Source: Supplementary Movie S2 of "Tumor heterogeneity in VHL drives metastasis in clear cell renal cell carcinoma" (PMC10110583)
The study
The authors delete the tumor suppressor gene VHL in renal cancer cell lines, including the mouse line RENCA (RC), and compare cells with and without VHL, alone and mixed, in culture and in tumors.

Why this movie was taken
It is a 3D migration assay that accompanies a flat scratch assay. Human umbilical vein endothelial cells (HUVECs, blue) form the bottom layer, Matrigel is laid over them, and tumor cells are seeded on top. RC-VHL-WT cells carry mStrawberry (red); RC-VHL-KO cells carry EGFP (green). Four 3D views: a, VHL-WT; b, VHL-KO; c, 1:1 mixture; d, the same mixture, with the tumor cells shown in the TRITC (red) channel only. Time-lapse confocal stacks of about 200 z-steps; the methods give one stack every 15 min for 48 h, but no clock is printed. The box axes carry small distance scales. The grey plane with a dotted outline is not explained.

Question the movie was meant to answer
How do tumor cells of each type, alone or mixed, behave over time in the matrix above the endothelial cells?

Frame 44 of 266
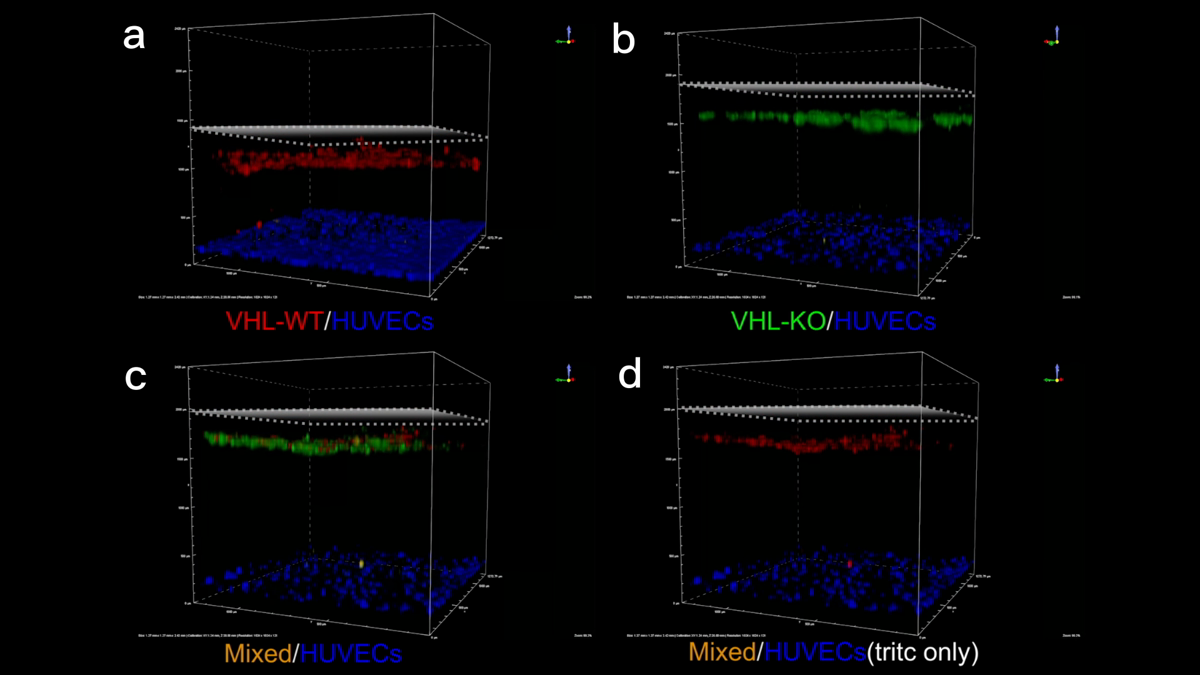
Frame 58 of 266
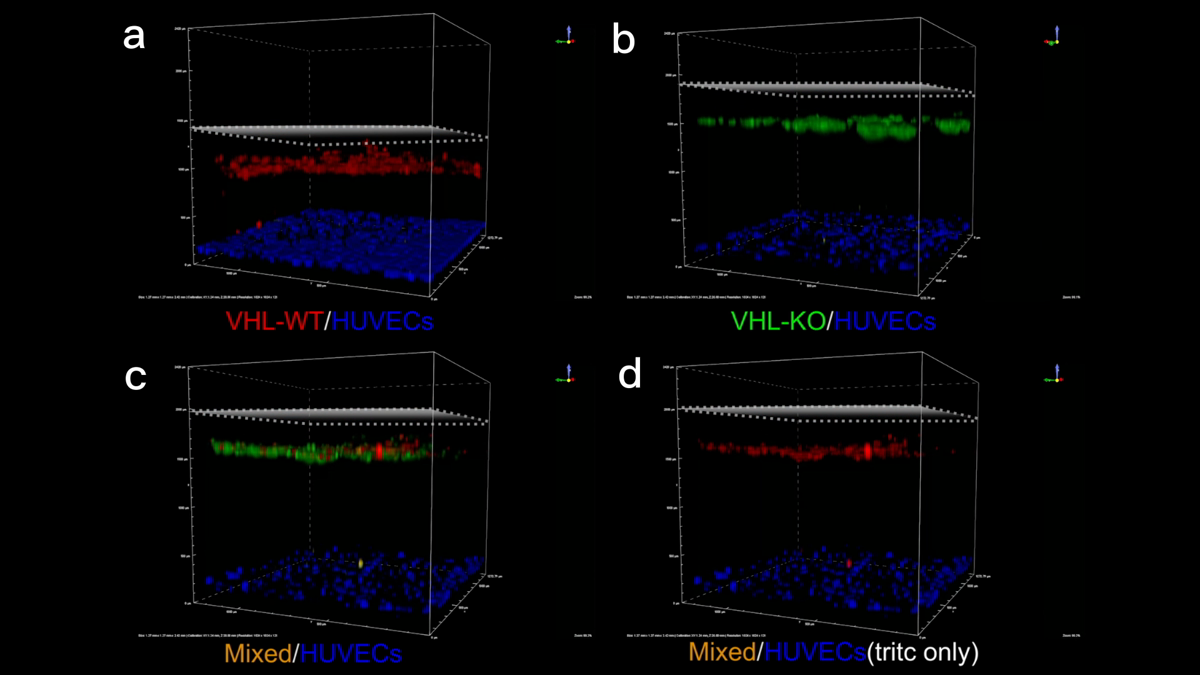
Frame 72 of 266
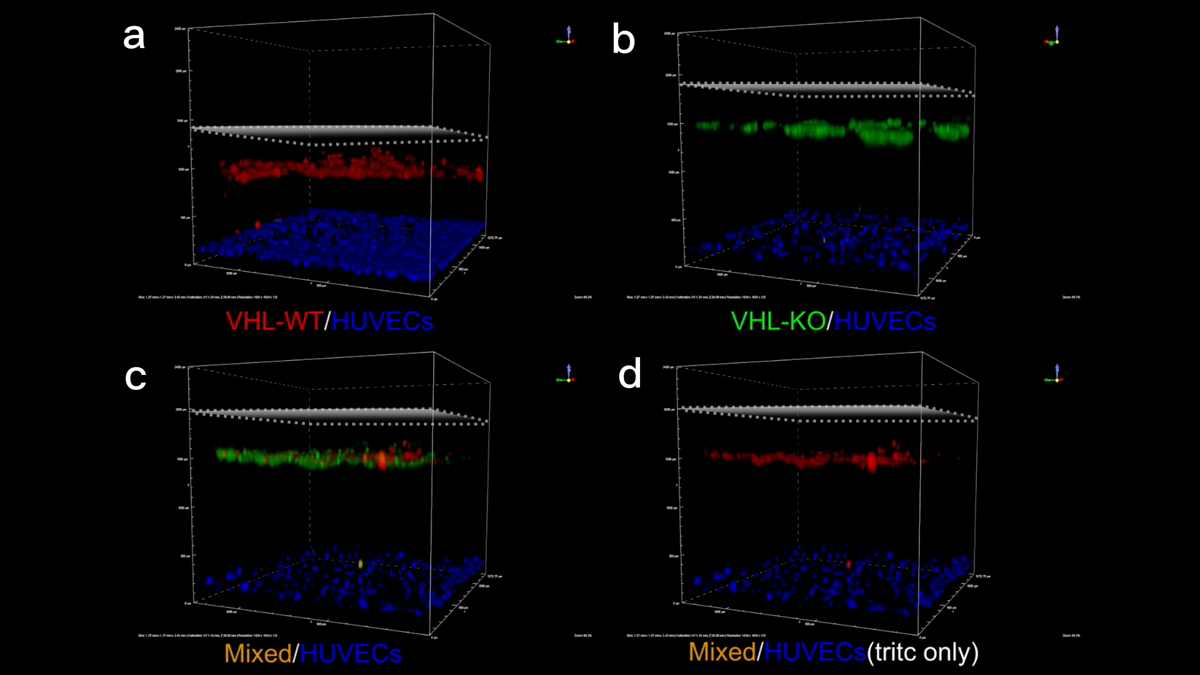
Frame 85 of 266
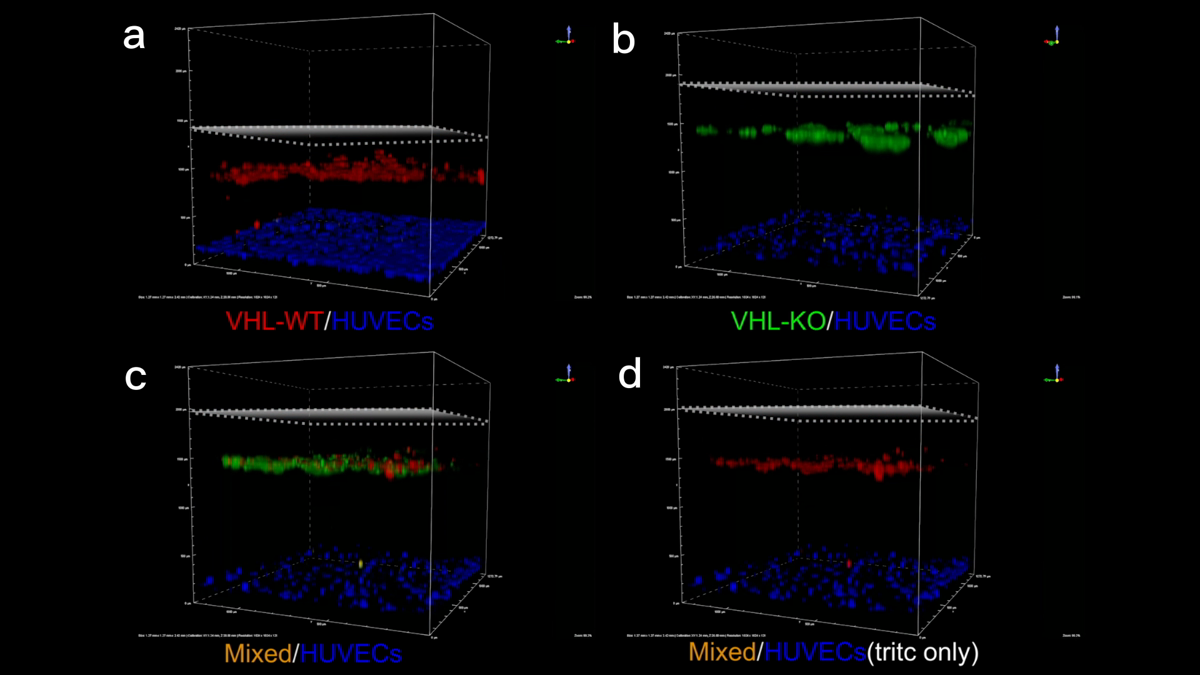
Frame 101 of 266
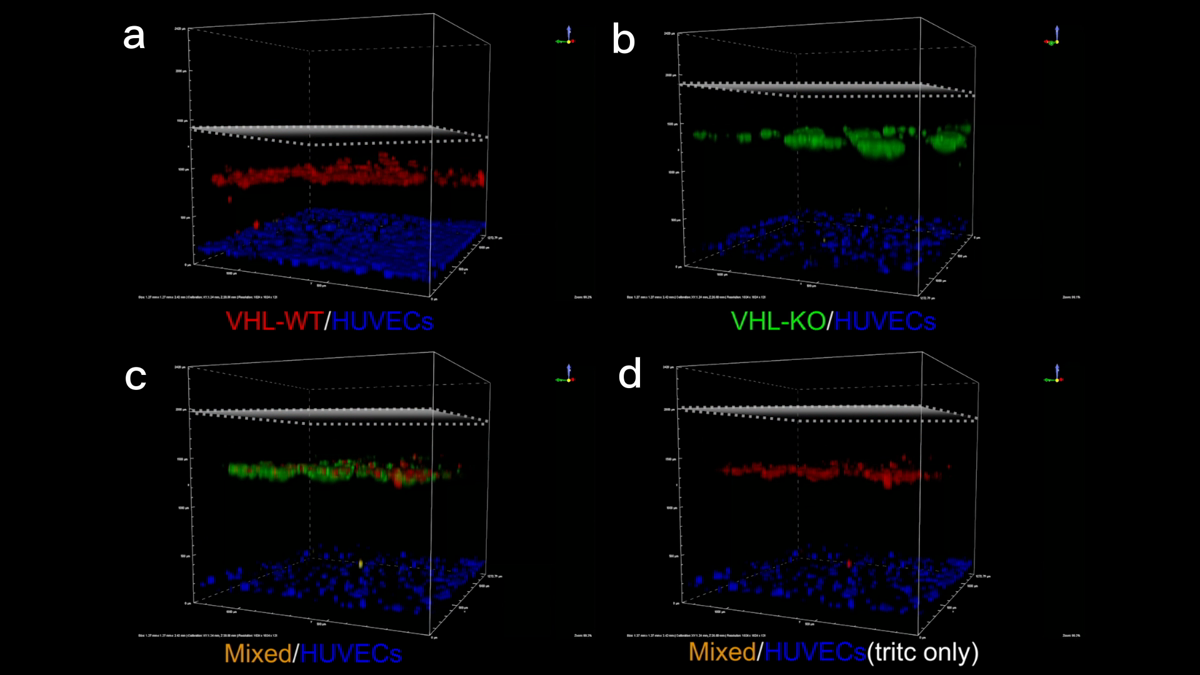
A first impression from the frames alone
Descent falls off with height above the floor, as in a compacting gel. Frames: once the speck stands clear of the layer (about frame 51), it sinks roughly half as far as the layer above it, and the object near the HUVECs barely drops. Each keeps a roughly similar share of its height above the local floor. The earlier estimate that all three layers lost about 40-45% of their starting height, although absolute distances differed, fits the same rule. Inference: much of the motion could be vertical compaction or creep of the Matrigel carrying cells down, so the distance ranking WT < KO < mixed may largely reflect gel thickness. Alternative: the lower objects are dead or anchored cells and only the layer migrates.

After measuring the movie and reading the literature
Sinking gel may carry tumor cells down
In a test meant to show tumor cells crawling down through a gel, one dim speck deep in the gel at first sank about as fast as the cells and then nearly stopped, which hints, without a control to prove it, that part of the cells' early descent is the soft matrix sinking under them.

What cannot be tested comes first. Whether the gel moves needs beads in height-matched gels, with and without cells. The movie shows one gel per condition and no such control, so cause is inferred.

The movie asks how far tumor cells travel down through Matrigel toward endothelial cells, and treats the fall of the layer as migration. The first reader noticed that lower objects in the VHL-WT gel fall less, and suggested a compacting gel. The pattern is real. A speck below the WT layer fell 81-90 µm between frames 51 and 147, against about 145-160 µm for the layer above it, and two objects near the floor moved only 6-7 µm. The floor stayed still. The layers in all three gels lost 40-43% of their height.

The proposed rule, a constant share of height, holds at the end and for the WT speck over frames 51-85, but 3 of 5 objects break it at every depth the box allows. Two fall too far early and one too little late. The layers had lost 27%, 22% and 15% by frame 44, so equal endpoints are partly coincidence.

The most telling object is one dim, near-neutral speck deep in the KO gel, probably debris. It fell 85-130 µm over frames 5-20 while the layer fell 120 µm, then slowed to about a tenth of the layer's rate. One faint red object in the WT gel fell at about two thirds of the layer's speed early on; the two near-floor objects were slow throughout. This fits, but does not prove, a soft matrix coming to rest from the bottom up and carrying cells with it.

Several measurements speak against settling as the whole cause. Aligned by stack, the KO layer was already about 30% faster than WT in stacks 4-10, and WT lagged from stack 10. After frame 44 the KO layer fell about 380 µm while the speck fell 44-68 µm. Objects drifted sideways as far as they fell, and layers thickened. Migration or traction may dominate late.

The paper says the assay reaffirmed the flat scratch results. Its legend gives a gel of about 2 mm, whereas the WT layer starts near 1.3 mm. The graph, Supplementary Fig. 4g, would not open; Figs 5 and 6 do not show this assay. The nearest known work used beads to show Matrigel pulled sideways by invading cells (PMC8678614). What remains new is floor-up arrest and unequal gel depth as a caution on one 3D ranking. The flat assays are unaffected.

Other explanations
1. Uniform (affine) compaction, about 10%. For: 40-43% endpoint loss in 3 of 3 gels; WT speck over 51-85. Against: 3 of 5 objects break the rule at every allowed depth; percent loss unequal at equal times.

2. Active migration of the layer as the main cause, lower objects dead or anchored, about 30%. For: KO fastest at the start; late KO descent not shared by the speck below; layers thicken on screen (KO sd 2.2 to 5.6 px, though growth also does this). Against: truly anchored objects should not fall by 36-290 µm; the WT speck brightens about 8-10-fold and A about 1.5-fold, which suggests living cells, though the KO speck and B show no such growth; early layer speeds differ by about 30%, while flat-assay speeds read from Fig. 5d differ about threefold.

3. Each object sediments by itself in weakly gelled matrix, about 15-20%. For: early speeds similar in sheet and speck; stopping near the floor. Against: a sheet and a speck are not expected to share a speed; the WT speck is still suspended at the end.

4. Cell traction pulling the gel, as an added component, about 40% (not exclusive). For: sideways shifts, WT layer sd falling from 70 to 56 px, clusters drawing together. Against: does not by itself explain bottom-up arrest.

5. Drift, refocusing or display artefact, under 3%: floor still.

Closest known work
Nearest, opened (selected passages): PMC8678614. Cells under a ~500 µm Matrigel layer; beads in the gel show Matrigel pulled to the centre in the x-y plane while invasive cells cluster and migrate vertically. Same: Matrigel itself moves during a vertical migration assay, shown with beads. Left as new: downward movement of objects inside the gel toward the floor, stopping from below upward, and the confound of gel depth with tumor genotype. Theirs is shown with beads; here it is inferred from 5 objects.

PMC6702460 (opened): fibroblast contraction of collagen; my height and compaction terms gave no match.
PMC9523704 (abstract only): nanoscale matrix displacement around invading breast cancer cells.
PMC11285874 (abstract only): migration versus convection in cell aggregates.
Searches for settling, thinning or depth confounds and VHL co-culture invasion showed no report of this case among titles and abstracts returned.

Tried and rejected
Drift: rejected, floor still. Lower objects all dead: unlikely for the WT speck and A, which brighten; not excluded for B or the KO speck. Uniform share of height: fits endpoints and one window, fails elsewhere. My first statement that all layers share one early speed came from frame-aligned panels; aligned by stack, KO is about 30% faster and WT lags from stack 10, so it was narrowed. Local flow tracking in the layer was unreliable in panels a and b and gives no numbers here. A green speck below the KO layer appears only from about frame 95 and falls with the layer; my tracker failed on it, so it is not counted, but it would not argue for arrest. First floor registration crashed and was rerun. Layer heights before about frame 5 are affected by the grey plane hiding cells.

